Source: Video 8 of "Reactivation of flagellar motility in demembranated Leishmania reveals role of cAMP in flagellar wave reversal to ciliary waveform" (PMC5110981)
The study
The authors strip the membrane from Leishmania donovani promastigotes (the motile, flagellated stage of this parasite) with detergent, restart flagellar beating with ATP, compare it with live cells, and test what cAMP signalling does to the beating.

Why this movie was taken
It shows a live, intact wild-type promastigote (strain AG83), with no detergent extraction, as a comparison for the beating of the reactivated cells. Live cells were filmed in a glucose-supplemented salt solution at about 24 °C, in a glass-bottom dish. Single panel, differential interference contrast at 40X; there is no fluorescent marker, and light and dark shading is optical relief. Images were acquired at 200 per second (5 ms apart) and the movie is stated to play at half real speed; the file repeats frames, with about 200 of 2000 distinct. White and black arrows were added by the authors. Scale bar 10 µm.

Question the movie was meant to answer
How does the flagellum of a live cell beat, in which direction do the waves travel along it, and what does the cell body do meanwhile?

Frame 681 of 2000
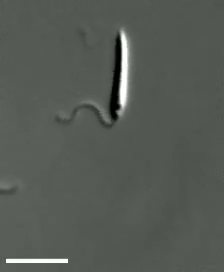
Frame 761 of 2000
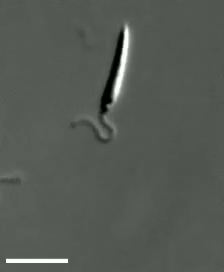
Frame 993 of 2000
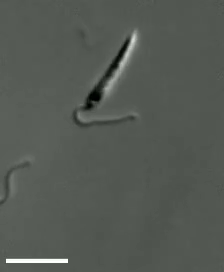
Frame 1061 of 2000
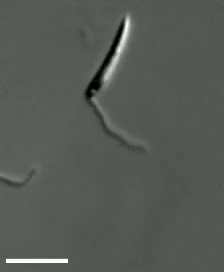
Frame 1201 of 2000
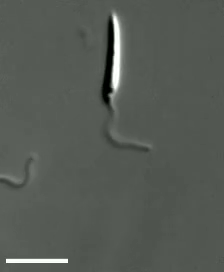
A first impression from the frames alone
A stalled base-to-tip bend tightens into a loop, then returns to the base before the flagellum straightens and reverses its beat. Seen: the proximal reverse bend moves out and stops about 4 µm from the pocket. It closes into a self-crossing loop (frame 911), opens into a hook (968-993) and is back at the pocket by frame 1025. No opposite bend starts behind it, while the older distal bend still runs off the tip. The shaft then extends nearly straight, and waves next run tip to base. Known: a stalled, reversing wave was reported for the opposite switch (PMC7595685, cited in my summary). Inference: loss of dynein side-switching near the base, rather than arrest of the whole axoneme, may open the changeover, and the retreating bend may itself be the first tip-to-base wave. Alternatives are elastic unwinding, or contact of the crossing shaft with itself or the cell body holding the bend in place.

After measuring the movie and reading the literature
A flagellar bend stalls, then travels back
In one live Leishmania cell, at its only filmed change from turning beat to swimming beat, the last outward-moving bend stopped about 5 µm along the flagellum as the flagellum folded over its own base, and then ran back to the base still sharply bent.

Leishmania swims with waves running from flagellar tip to base and turns with slower, strongly bent waves running from base to tip. This movie holds one change from turning to swimming, in one cell. Everything below rests on that single event.

The core sighting is real. The last outward bend leaves the base, holds at about 5 µm for roughly eight distinct images while the distal shaft crosses the neck, and then moves back: its distal edge falls from 7.7 to 1.2 µm in about eight images while its sharpness stays near 1 per µm. Tracing jitter is far smaller. All five earlier reverse bends ran outward without stalling, four judged by eye.

Two details were wrong. An opposite flexure does form at the neck; what fails is its release. And the older distal bend slows and fades rather than clearly running off the tip. A purely basal failure of motor switching is therefore not established.

The cause of the stall is untested, and one measurement speaks against a spontaneous stall. The bend advances at full rate until the distal limb closes on the base, stops as the projected gap drops below 1 µm, and starts back as the gap reopens. The preceding cycle came no closer than 1.2 µm. Contact is thus a serious rival. Bends in a cAMP-treated reactivated cell passed outward beside the body, but without a closed loop.

The return is better supported as active, though not proved. A passive elastic filament started from the traced shapes loses its sharpness: at the stage where the real bend still peaks at 1.00 per µm, 13 of 14 runs gave 0.32-0.42 and the other 0.63. Against this, two runs matched the peak at an earlier stage and one at a later stage, and passive runs also conserved the body-to-shaft angle, so that angle is no evidence for activity. Motor holding with progressive release was not modelled.

Weak inward distal bends become recognisable only near i100, after most of the return. Initiation intervals had lengthened beforehand: 12, 12, 16, 16 and 21 images. Absolute times may be wrong by up to twofold.

The source paper mentions only the straight 'spear' stage, marked after the bend has returned; no figure viewed shows the event. The nearest paper, PMC7595685, reports a stalled, reversing wave at the opposite switch. What remains new is one mirror-direction example, absent from the three other movies opened, which contain no such switch. More switches, especially without self-contact, would decide it.

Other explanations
1. Self-contact stops and holds the bend (about 40% as cause of the stall). For: timing in a check, loop crossing, no comparable closeness in the preceding cycle. Against: it explains the hold better than the inward travel; in Video 7 bends pass outward with the shaft beside the body, though in a demembranated cell with no closed loop. Contact depth cannot be told from a projection.
2. Passive elastic unwinding (about 10%). Simple recoil fails on shape in 14 of 14 runs at the 119° stage, but partial matches exist at other stages, and recoil with internal friction or slowly detaching motors was not modelled.
3. Bend held by motors and released progressively from the distal side, without a true inward wave (about 25%). It would also give constant peak curvature and a retreating edge; not separable from an inward wave here.
4. Projection or tracing artefact (under 5%). Visible length 11.9-13.7 µm in i76-i111, hook plain in raw images.
5. Splice or repeated frames: duplication is regular, no jump seen.

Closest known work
PMC7595685 (opened at search passages) is nearest: in L. mexicana, at the opposite switch, a tip-to-base wave stalls and reverses, then moves gradually to the tip. Same: a stalled bend that reverses at a mode switch. Left as new: the same kind of event at the return switch (1 event), with recognisable distal waves only after most of the return; there, distal waves continue during the stall.
PMC9536576 (opened at passages): T. brucei reversals and dwell times; no returning bend in passages read.
PMC12637542 (opened at passages): dynein mutants, beat switching; notes the base-to-tip beat is hard to trace because the flagellum crosses the cell.
PMC11148470 (opened at passages): beat types and switching; excludes self-crossing flagella.
PMC8238501 (listing only): run and tumble in L. mexicana.
Older Crithidia papers and Gadelha 2007 were not available, so an earlier description cannot be excluded.

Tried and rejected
Automatic tracing failed when the flagellum folded near the body. The opposite signal at the very base of the kymograph is partly end-of-trace uncertainty; body-axis angles were used. Pixel spectra of the main cell in i112-160 and i36-86 returned whole-cell motion. Black-arrow detections other than i103 look like the neighbouring cell or flagellum. Conserved body-to-shaft turning, used earlier as evidence for activity, is withdrawn because passive runs also show it. Model times and speeds in µm/s are not relied on.

